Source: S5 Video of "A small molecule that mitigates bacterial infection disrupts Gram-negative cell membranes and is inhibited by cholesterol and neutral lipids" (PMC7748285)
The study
The authors take a small molecule, JD1, from a chemical library and examine what it does to Salmonella enterica serovar Typhimurium, in broth and inside host cells, and to the host cells themselves.

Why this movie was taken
It is one of a live-imaging dose series (DMSO control and several JD1 doses); this one is 1.7 µM JD1. RAW 264.7 mouse macrophage-like cells (grey, transmitted-light-type image) were infected with S. Typhimurium SL1344 carrying a chromosomal sifB::gfp reporter (green, GFP made by the bacteria). Gentamicin, an antibiotic acting on extracellular bacteria, is in the medium (about 30 µg/mL after compound addition). Single panel; confocal, 40x; the GFP is a maximum projection of five planes over 15 µm. One image every 30 min; printed clock 0 to 16 hours, with 0 at compound addition, about 2 h after infection. Scale bar 20 µm. The label 'D13' is not explained in the paper; it probably denotes JD1.

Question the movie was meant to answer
How do the GFP signal and the macrophages change, if at all, over the hours after 1.7 µM JD1 is added?

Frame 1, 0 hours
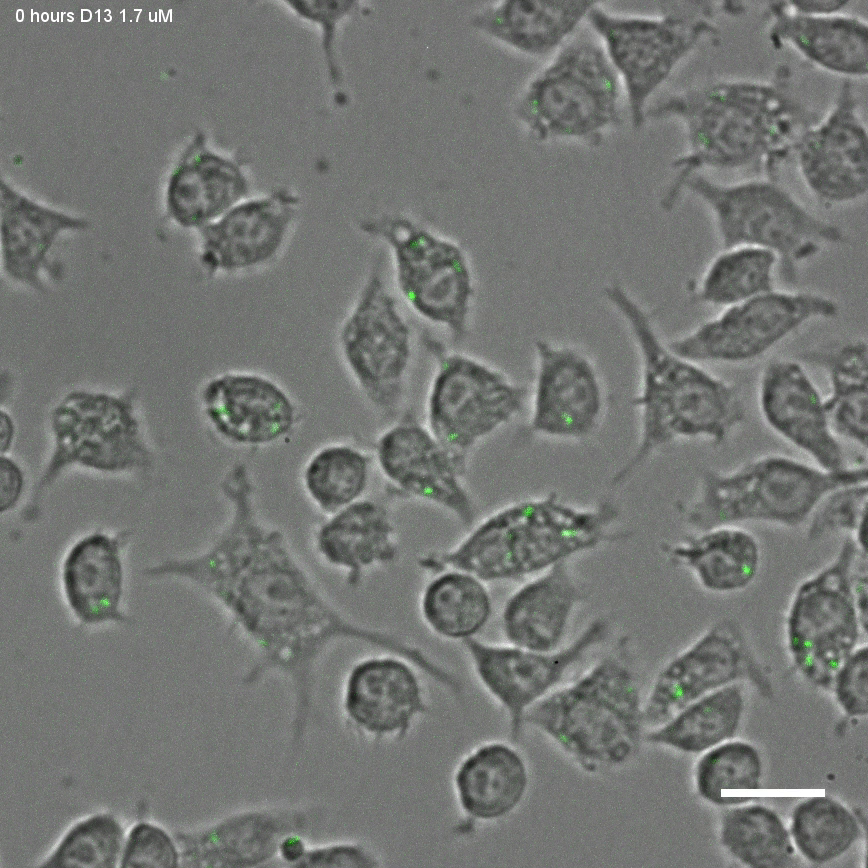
The system is a macrophage infection in which *Salmonella* lives inside the cell that engulfed it. RAW 264.7 cells take bacteria into phagosomes; from other work, acidification and scarce nutrients there activate the SsrA/SsrB regulators, which switch on SPI-2 genes including *sifB*. SPI-2 effectors help remodel the phagosome into a vacuole where the bacteria can replicate. The *sifB::gfp* signal therefore reports bacteria that have sensed this compartment and made GFP, so it reflects both bacterial number and expression per bacterium. Gentamicin limits regrowth outside cells, so later increases should come mainly from intracellular bacteria. The experiment asks whether 1.7 µM JD1 alters that course, and whether the macrophages tolerate it.

At compound addition, infection is early and uneven. Many macrophages hold one to several small GFP foci, about 1–2 µm across, mostly in the cytoplasm around the nucleus and consistent with single bacteria or small clusters; others show none, being uninfected or holding bacteria with too little GFP to detect. No cell is packed with signal. The macrophages look largely intact, with discernible nuclei in many: some are spread with long processes, others rounded, and several contain refractile vacuoles. This mixture is the pre-treatment baseline, so rounding or vacuoles alone cannot later be blamed on JD1.

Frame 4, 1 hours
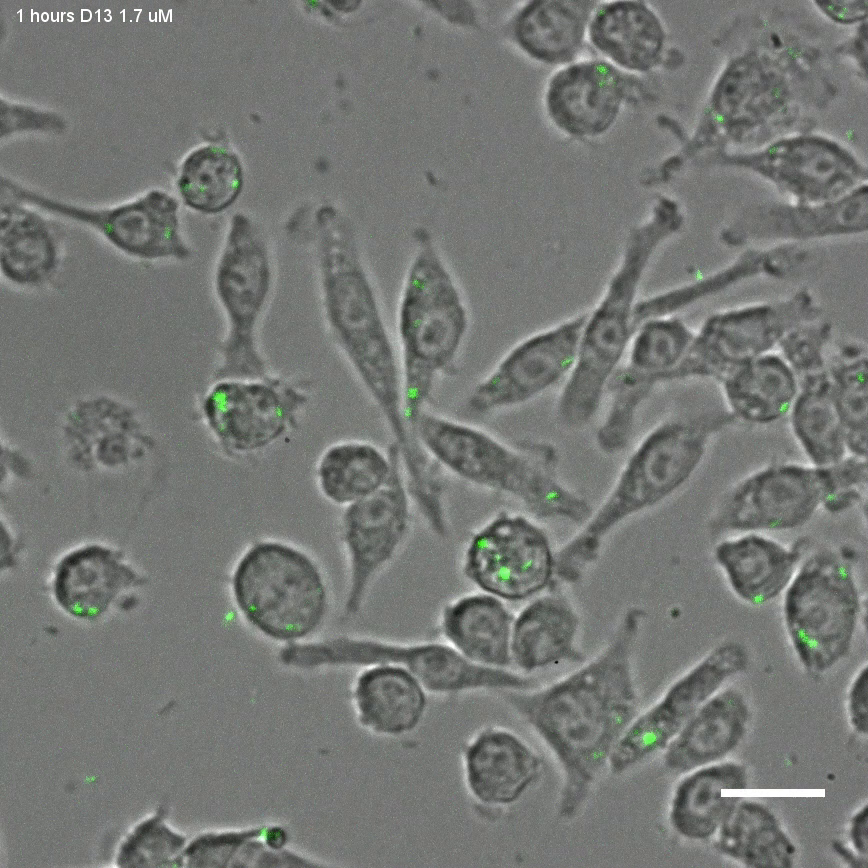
The infection is still at an early stage, but the total *sifB::gfp* signal has roughly doubled in the first hour or so, and a few macrophages carry most of the gain. The central vacuolated cell, the oval cell to its left and one elongated cell near the lower right now hold brighter, larger foci, while many neighbours keep one or two small ones or none. The lower-right cell's main focus has grown from about 2 to 3 µm wide. This could mean more GFP per bacterium as SPI-2 expression builds, early replication, or vacuoles gathering together, which the projection cannot separate. JD1 has not cleared the signal.

Most macrophages remain active: several have stretched into spindles and moved, carrying their foci along. The central infected cell contracted from spread to round while keeping its bacteria. The large spread cell at lower left rounded abruptly in the last step, staying big and smooth-edged, possibly entering mitosis. One heavily granular cell, already so at addition, collapsed early into a flat, grainy remnant, probably dead. With little GFP there and no control in view, neither infection nor JD1 can be blamed.

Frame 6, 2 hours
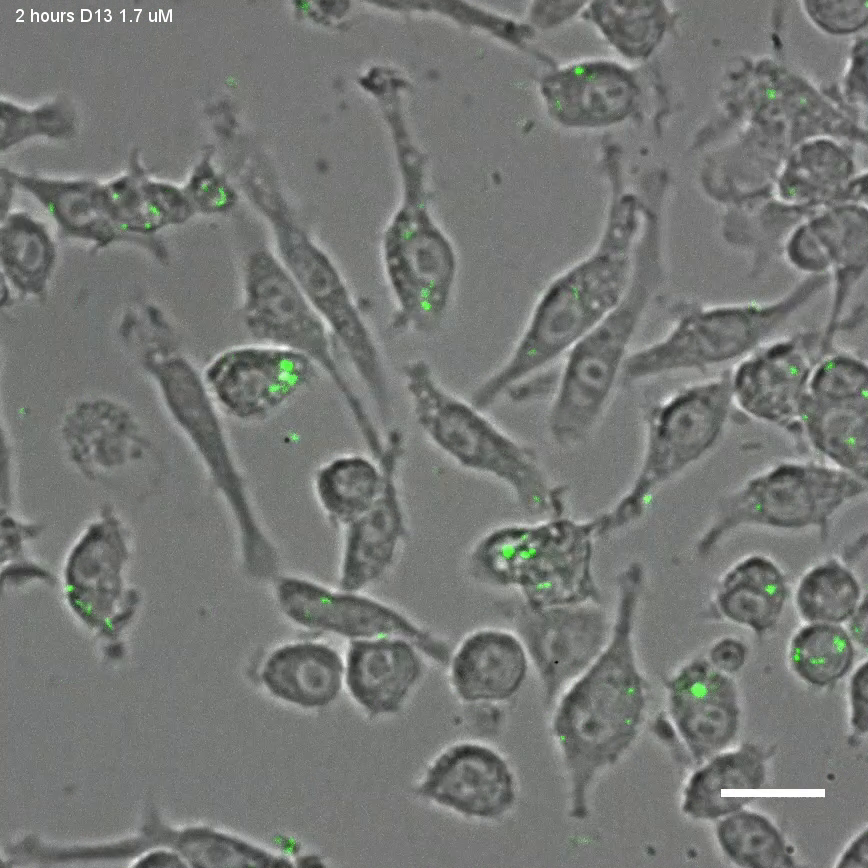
One infected macrophage probably dies in this hour, while the infection as a whole expands little. The elongated lower-right host loses its spindle outline and leaves two pieces: a body carrying one strong *sifB::gfp* focus over 3 µm wide, now lying against its GFP-poor neighbour, and a small round body about 6 µm wide with a dense, dark core. The core resembles a condensed nucleus, so apoptosis fits best, though neither infection nor JD1 can be assigned as the cause. In the vacuolated cell left of centre, the foci shift to the opposite side and become more compact. Replication, more GFP per bacterium or gathering of vacuoles could each explain such clusters. JD1 has not visibly cleared the bacteria, but GFP is stable enough to outlast a loss of viability, so persistent signal does not prove that they are alive.

The other hosts remain motile. The central heavily infected cell spreads again, showing its rounding was reversible, and a spindle cell withdraws its long tail, drawing foci toward its body. The large round cell is replaced by smaller cells and the local group gains one, consistent with the suspected mitosis, although cytokinesis was not caught. Widespread collapse is absent; the grainy remnant persists.

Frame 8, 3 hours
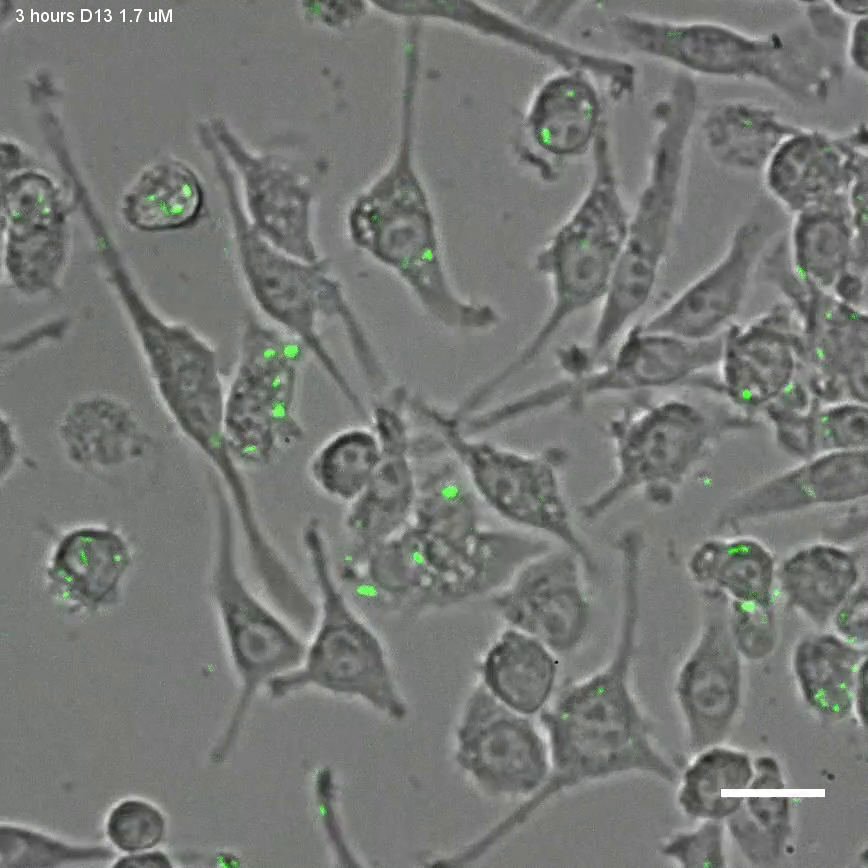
The infection is being redistributed within its hosts more than it is expanding. The central heavily infected macrophage stays compact for the first half hour, then flattens into a broad, thin sheet with its refractile vacuoles near the middle and its bright *sifB::gfp* foci up to about 25 µm apart. In the vacuolated cell to its left, the tight cluster also breaks into separate foci. Those earlier clusters were therefore at least partly vacuoles gathered together, and cell spreading, probably with microtubule-based transport, can pull them apart. Foci of 3–4 µm may be small bacterial groups, but neither steady GFP gain nor clearance is evident.

The remains of the dying lower-right host move off the GFP-poor cell beneath, taking the strong focus with them. They then touch the rounded infected macrophage just above, which until now held one focus. That contact could be the start of engulfment.

The other hosts tolerate this interval: uninfected-looking cells extend long processes, while some infected cells round up, including one at lower left, without collapsing.

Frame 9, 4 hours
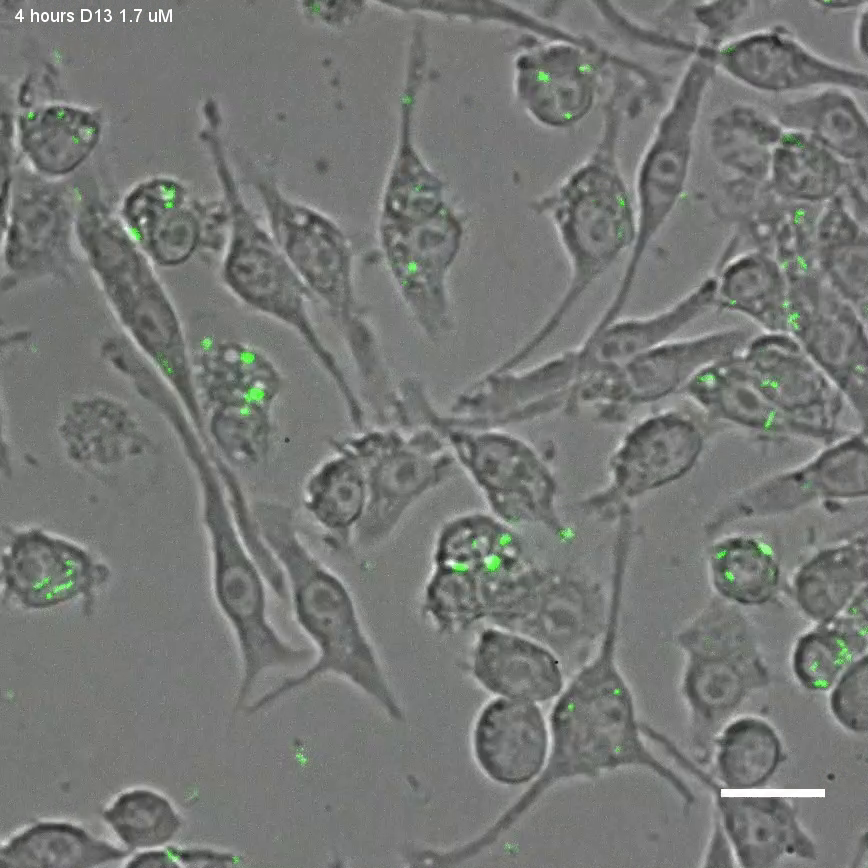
A macrophage has probably engulfed a dead neighbour's *Salmonella*. The remains of the lower-right host and their strong *sifB::gfp* focus are gone, while the rounded macrophage they touched now holds three bright foci instead of one and about two and a half times its signal of an hour earlier. Uptake itself was not seen, and local growth could add to the gain. In other work, live *Salmonella* passes between macrophages in contact (PMC4786427).

Some infected macrophages also carry more distinct, rod-shaped signals. The rounded cell at lower left shows several roughly parallel rods, about 3–5 µm long, where it had smaller scattered foci, and similar rods appear in the crowded group at right. These are probably individual bacteria or short end-to-end pairs. Growth or division, stronger expression, or simply their lying flatter in view could explain them. The large spread cell at the bottom still holds only a few small foci, so the rise is uneven.

The central heavily infected cell contracts again, bringing its scattered foci and vacuoles back together, so this brighter-looking cluster need not mean growth. Uninfected-looking cells still remodel their processes, and one beside the large spread cell rounds up smoothly, without collapsing. No widespread host death is evident.

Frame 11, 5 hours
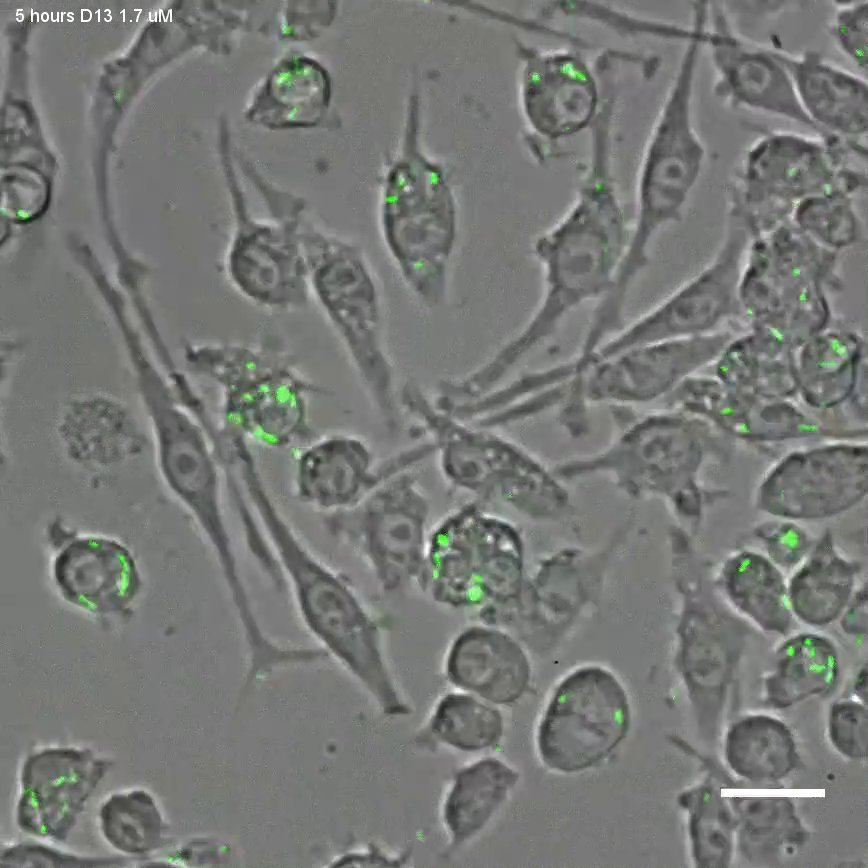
The infected macrophages still support an uneven rise in *sifB::gfp* signal, whose total is now roughly three to four times that at compound addition, and host division continues around them. The rounded lower-left cell keeps its bright rods, now curved along its margin around the nucleus, and the pear-shaped cell near the top goes from one or two foci to several brighter ones. Slow replication or more GFP per bacterium would fit both. The rod-bearing cell at the lower left edge crawled into the field, so it is not new growth. The central infected cell stretched, parting its two main clusters, then rounded again; its left neighbour likewise gathered dispersed foci.

The smooth round cell noted last time is replaced within half an hour by two smaller cells, one of which then spreads, so its rounding was almost certainly mitotic. The large spread infected cell beside it then retracts its processes into a big, smooth oval, keeping two foci at its edge. It is probably entering mitosis too, suggesting that neither light infection nor 1.7 µM JD1 blocks it. No new collapse is evident.

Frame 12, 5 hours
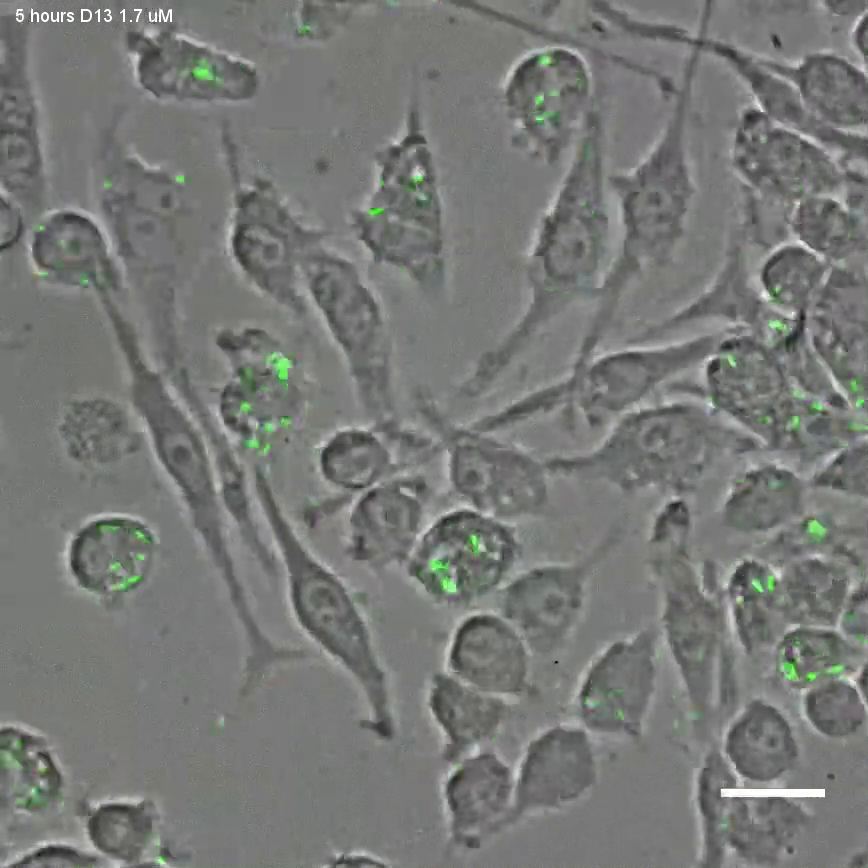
Host division goes ahead in a lightly infected macrophage, which splits its bacterial load unevenly. The large smooth oval, which had two foci at its edge, is replaced by two smaller cells. One already tapers and holds several faint *sifB::gfp* spots, while the other rounded cell shows none clearly. This fits completed mitosis, although cytokinesis fell between frames. Macrophage division probably hands *Salmonella* vacuoles to whichever daughter they lie in, so it can dilute infection per cell without killing bacteria. The spots' faintness could reflect separation of grouped bacteria or a change in depth.

Elsewhere, the signal is mainly rearranged. The lower-left cell rounds further while keeping its distinct rods, and the pear-shaped cell near the top also rounds, with its foci now spread through the body. The central infected cell stays round and bright. Neither clear growth nor clearance is evident at 1.7 µM JD1, and rounding without collapse argues against widespread host toxicity so far.

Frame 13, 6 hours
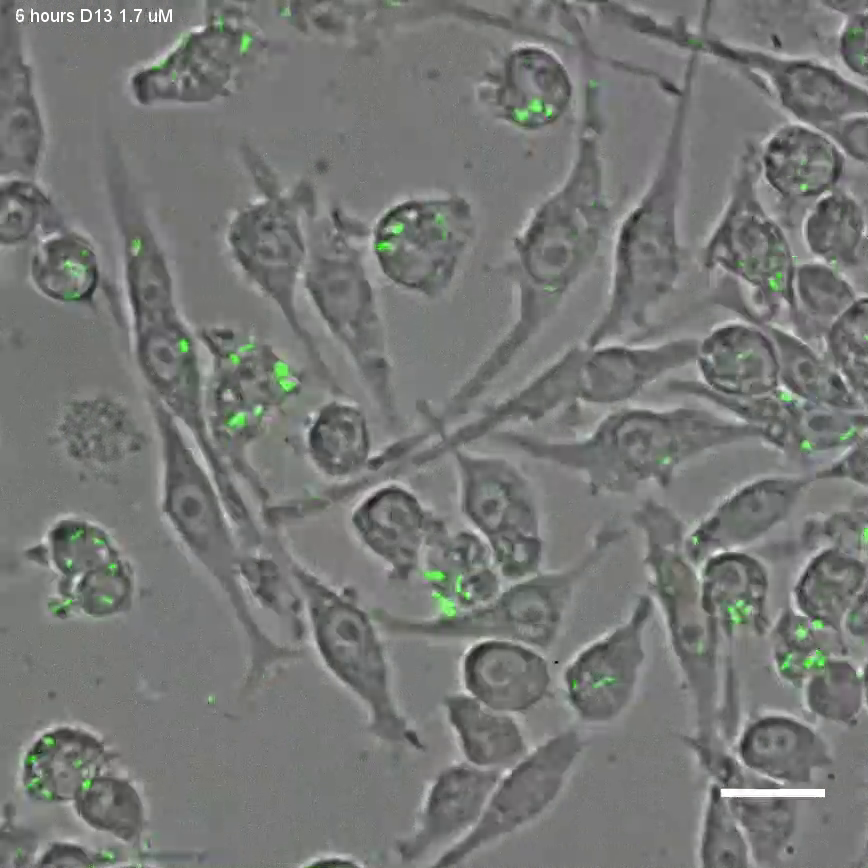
A macrophage with many bacteria now appears to divide and share them out. The round lower-left cell, with its rods along the margin, is replaced by two joined bodies of similar size, each with *sifB::gfp* signal, plus a small GFP-bearing protrusion. Late cytokinesis fits best, though fragmentation is possible until the bodies separate or spread. Unlike the lighter infection's uneven split, bacteria dispersed around this cell probably reached both daughters.

The central infected cell is now smaller and ragged, with its brightest foci at one edge. It contracted and recovered before, so this may be reshaping, overlap with neighbours or early breakup.

In the lightly infected daughter beyond it, faint spots have become crossing rods, so changed depth or orientation probably explains part of their earlier faintness. A cell to its right goes from two rods to a cluster beside its nucleus, through gathering, growth or a depth change. At 1.7 µM JD1, bacterial signal persists without general expansion, and most hosts stay intact.

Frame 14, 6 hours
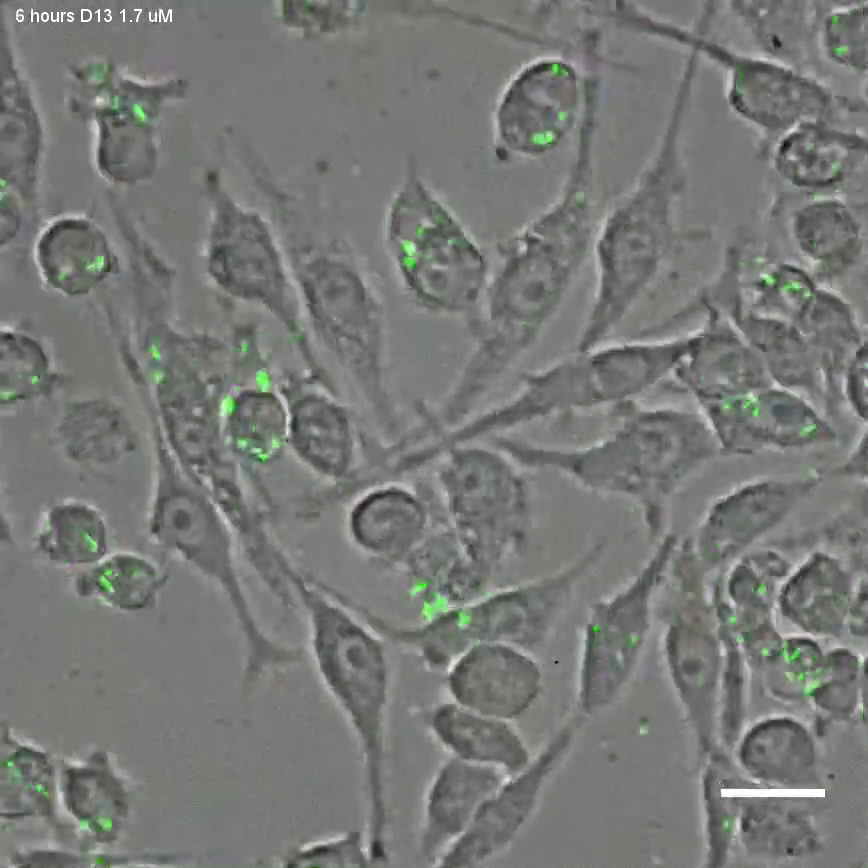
The macrophage suspected of late cytokinesis has now divided: its two joined bodies have become separate cells, each keeping rod-shaped *sifB::gfp* signal, which makes fragmentation unlikely. Mitosis thus passed bacteria to both daughters, spreading the infection without any bacteria having to escape.

The vacuolated infected cell left of centre appears to have contracted from a ragged, spread body into a compact sphere about 12 µm wide. Small foci line one margin, but its two brightest lie at or just beyond the opposite rim, perhaps in cytoplasm not yet retracted or in an overlapping neighbour. Reversible rounding, mitotic entry and early injury remain possible.

The pear-shaped cell near the top spreads again, showing its nucleus beside gathered foci, so its rounding was not terminal. In the lightly infected daughter, crossing rods separate as the cell elongates, probably by vacuole movement. The central infected cell stays grainy and ragged, its fate unresolved. At 1.7 µM JD1, bacterial signal is mainly redistributed, with neither clearance nor general expansion.

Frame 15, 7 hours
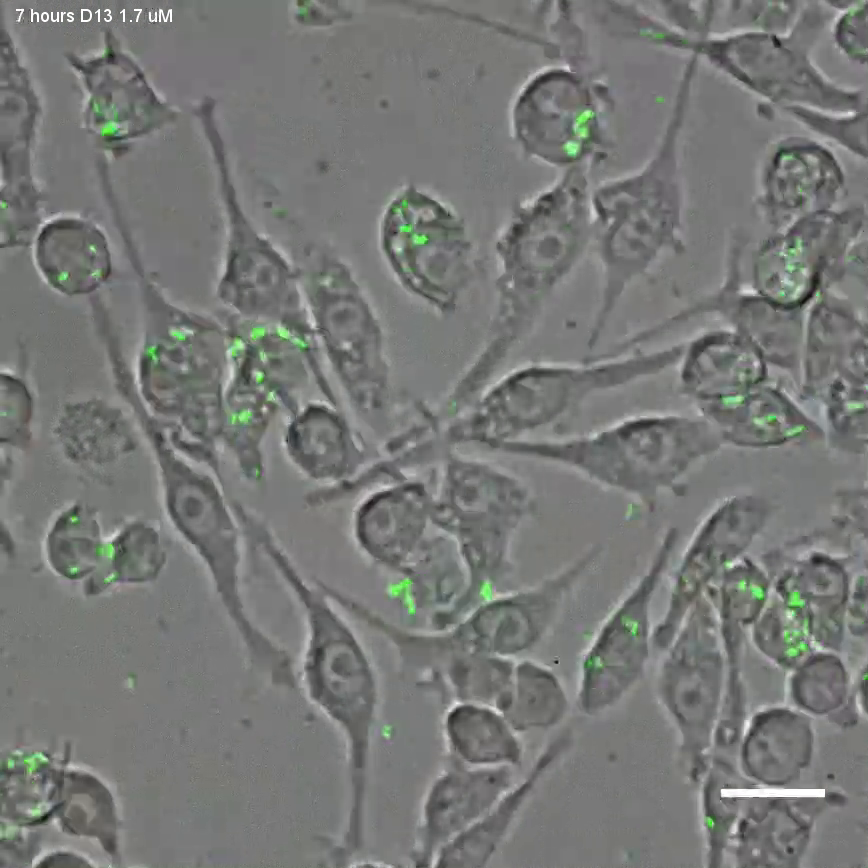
The vacuolated macrophage left of centre has respread, so its compact rounding was reversible and neither terminal nor mitotic. Its *sifB::gfp* foci now lie in an arc along the upper margin and down into a new tail. The two bright foci at its rim were probably in a thin part of this same cell. More separate foci are visible, but unfolding a packed cell could explain that without replication.

The central infected cell has changed from grainy and ragged to a thin, pale sheet, with bright clusters about 16 µm apart at opposite edges. Renewed flattening fits its earlier cycles, though loss of contents is not excluded. The two infected daughters at left touch again, with much of their signal near the contact.

Below the centre, a smooth round, uninfected-looking cell is replaced by two abutting cells, most likely another division. A few isolated foci lie between cells, as at earlier times, perhaps bacteria in shed fragments or loose ones drifting past; gentamicin should limit their growth. At 1.7 µM JD1, hosts still move and divide, without clear bacterial clearance or general expansion.

